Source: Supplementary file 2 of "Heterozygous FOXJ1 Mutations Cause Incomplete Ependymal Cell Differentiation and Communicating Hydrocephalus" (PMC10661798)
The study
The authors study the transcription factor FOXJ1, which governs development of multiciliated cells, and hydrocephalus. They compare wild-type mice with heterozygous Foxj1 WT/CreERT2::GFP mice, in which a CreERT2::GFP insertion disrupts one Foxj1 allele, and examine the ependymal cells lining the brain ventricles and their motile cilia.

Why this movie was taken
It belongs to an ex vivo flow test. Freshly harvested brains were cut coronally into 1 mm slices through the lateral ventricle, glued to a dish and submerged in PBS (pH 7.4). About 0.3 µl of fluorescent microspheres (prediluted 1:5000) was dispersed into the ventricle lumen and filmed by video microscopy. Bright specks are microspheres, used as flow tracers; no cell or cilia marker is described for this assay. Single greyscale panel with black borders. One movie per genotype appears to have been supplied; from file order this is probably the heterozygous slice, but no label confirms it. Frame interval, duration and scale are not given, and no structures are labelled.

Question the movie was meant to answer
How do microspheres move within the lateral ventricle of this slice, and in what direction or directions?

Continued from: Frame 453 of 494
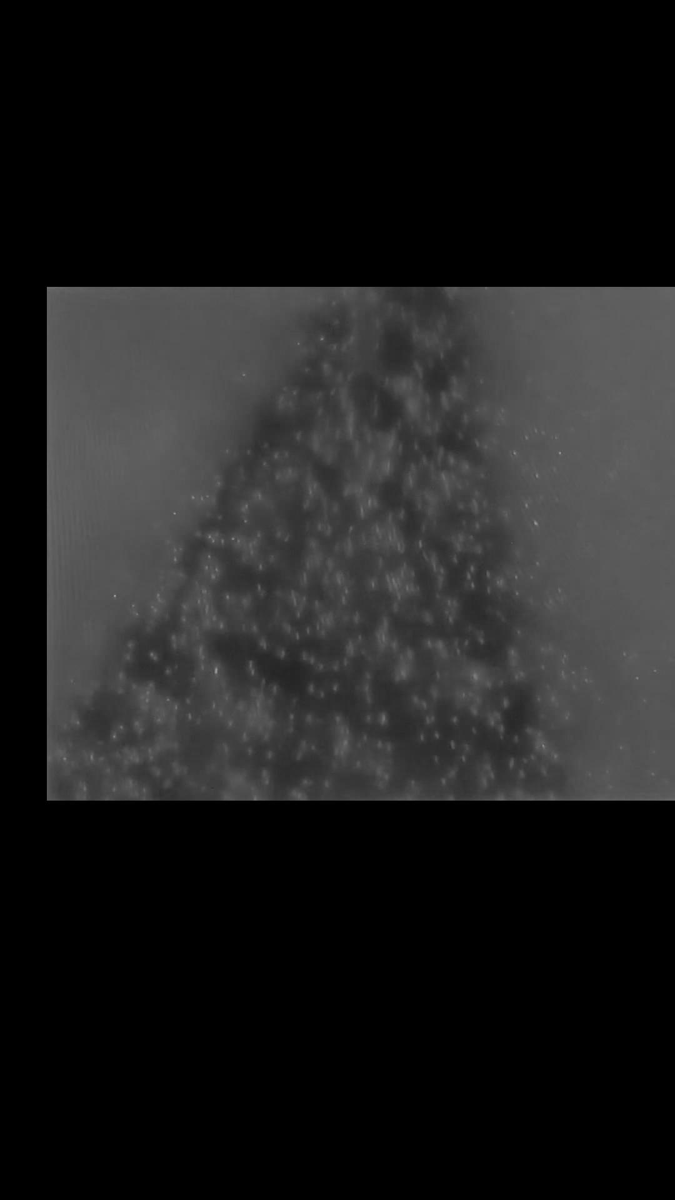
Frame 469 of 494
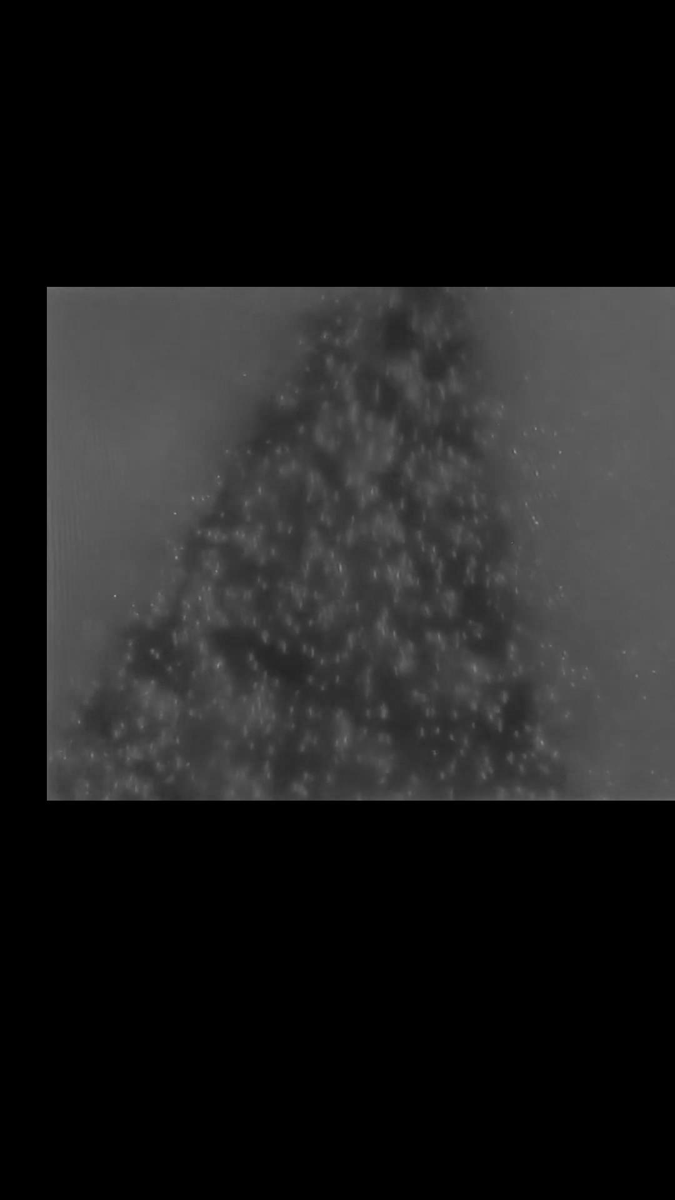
The ventricular fluid takes another step toward the narrow end, about midway through the interval, and then holds, so the last hold was again a repeated image and not a stalled current. The thin streak near the apex and the bead-poor pockets around it advance roughly twice as far as beads deep in the wide part. This displacement supports speeding up along the taper, as I inferred from streak length, although unequal bead depths could exaggerate it. Streak length itself is a weaker guide than I suggested, because many mid-lumen streaks look shorter and softer after the refresh without any sign of slowing.

Beads on the sloping-side tissue stay fixed. Those nearest the lumen on the opposite tissue creep slightly with the stream, again suggesting weak spill-over above the cut edge or slight flexing there. No wall-led layer appears, so ependymal cilia beyond this region and a persistent bulk current remain equally possible drivers.

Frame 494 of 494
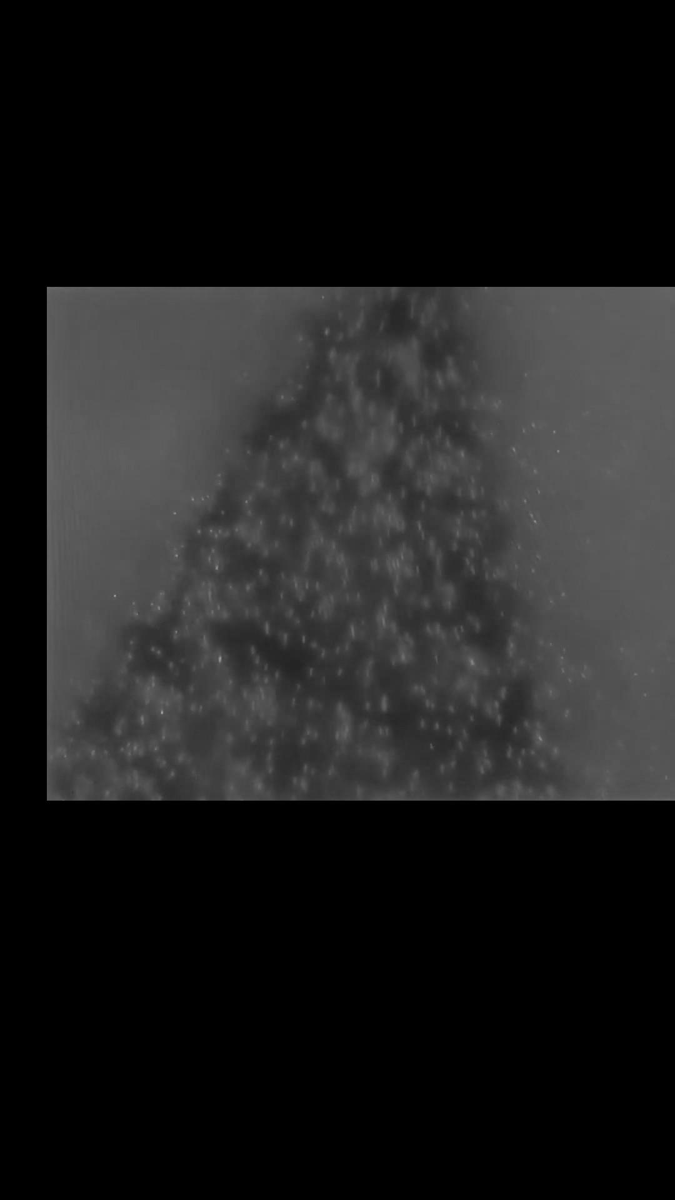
The ventricular fluid makes a final step toward the narrow end, late in the interval, and the clip ends with the stream still running one way. The thin streak near the apex and the bead-poor pocket ahead of it move somewhat more than half again as far as beads deep in the wide part. This again fits faster flow where the channel tapers.

Beads on the sloping-side tissue stay fixed. Within the lumen, those toward the sloping wall advance least, and those low beside the opposite wall about half as far as the core. Several beads over the opposite tissue creep the same way, some well away from the lumen, so the creep is not confined to the lumen's edge; a weak current above the slice explains it most simply, though slight tissue flexing is possible.

This movie therefore shows sustained, convergent, unidirectional transport. Ependymal cilia may drive it, but without visible beating, a wall-led layer, a time scale or a cilia-free control, it cannot establish their contribution or how Foxj1 dosage affects it.

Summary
The lateral ventricle holds fluid lined by ependymal cells, whose FOXJ1-dependent cilia help move cerebrospinal fluid; mice without FOXJ1 fail to form them (PMC9315228). Here neither cells nor cilia are resolved, and beads report the flow. At every step of the clip the luminal fluid moves toward the cavity's narrow end, converging from both sides. Mid-channel beads lead, moving roughly twice as far as those toward the walls, and a few beads on the sloping-side tissue stay fixed throughout. Speed rises along the taper, about doubling on average while the visible lumen narrows by a little more than half, as continuity requires. The size of that increase varies between steps, from about half again to more than double.

The clip is a sparse, looped sequence of about 22 distinct images, each held for about 24 frames. Frames 1–13 repeat the final image, frames 14–16 add one further step, and the wholesale change at frame 17 is a cut back to the start, not fast flow. If images are evenly spaced, the last third of the steps is nearly a fifth shorter than the first third, so the stream probably slows slightly.

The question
In this slice, microspheres in the lumen move smoothly and one way, toward the narrow end, along paths that tilt inward from both walls. No sustained reversal or vortex is visible. All 21 steps agree, so the direction is clear for this field, and so is the pattern: laminar, fastest in the middle and near the apex. True speed is unknown without scale or timing, depth is unresolved, and anatomical direction is unlabelled. The movie cannot say whether cilia drive the flow or whether losing one Foxj1 allele changes it.

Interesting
First, no fast layer appears beside the ependyma. The paper's other movie, probably the wild-type slice but unlabelled, looks different: beads hug one wall and move faster than the bulk, away from a narrow slit, while the bulk moves toward the slit and a vortex turns between them. So this kind of assay can reveal wall-hugging flow. That contrast would fit weaker or less organised ciliary drive here, but the slices may differ in level, focus and magnification, and one movie each cannot show a genotype effect. Ventricular-wall explants also carry both straight mainstream flow and curved local microflows (PMC11870595). Matched positions in several brains, with labelled cilia and slices with cilia stopped, would separate these.

Second, the slight slowing fits a decaying current left by adding the beads, which cilia alone need not produce. I am moderately sure of the slowing, but not of its cause. A longer timed recording would tell a decaying current from a sustained one.

Third, beads over the tissue opposite the sloping wall creep with the stream, less with distance from the lumen. Neighbours moving at different rates suggest fluid spilling over the cut margin more than flexing tissue. I am confident of the creep; the route is a guess. Volumetric bead tracking, or sealing the cut faces, would test it.

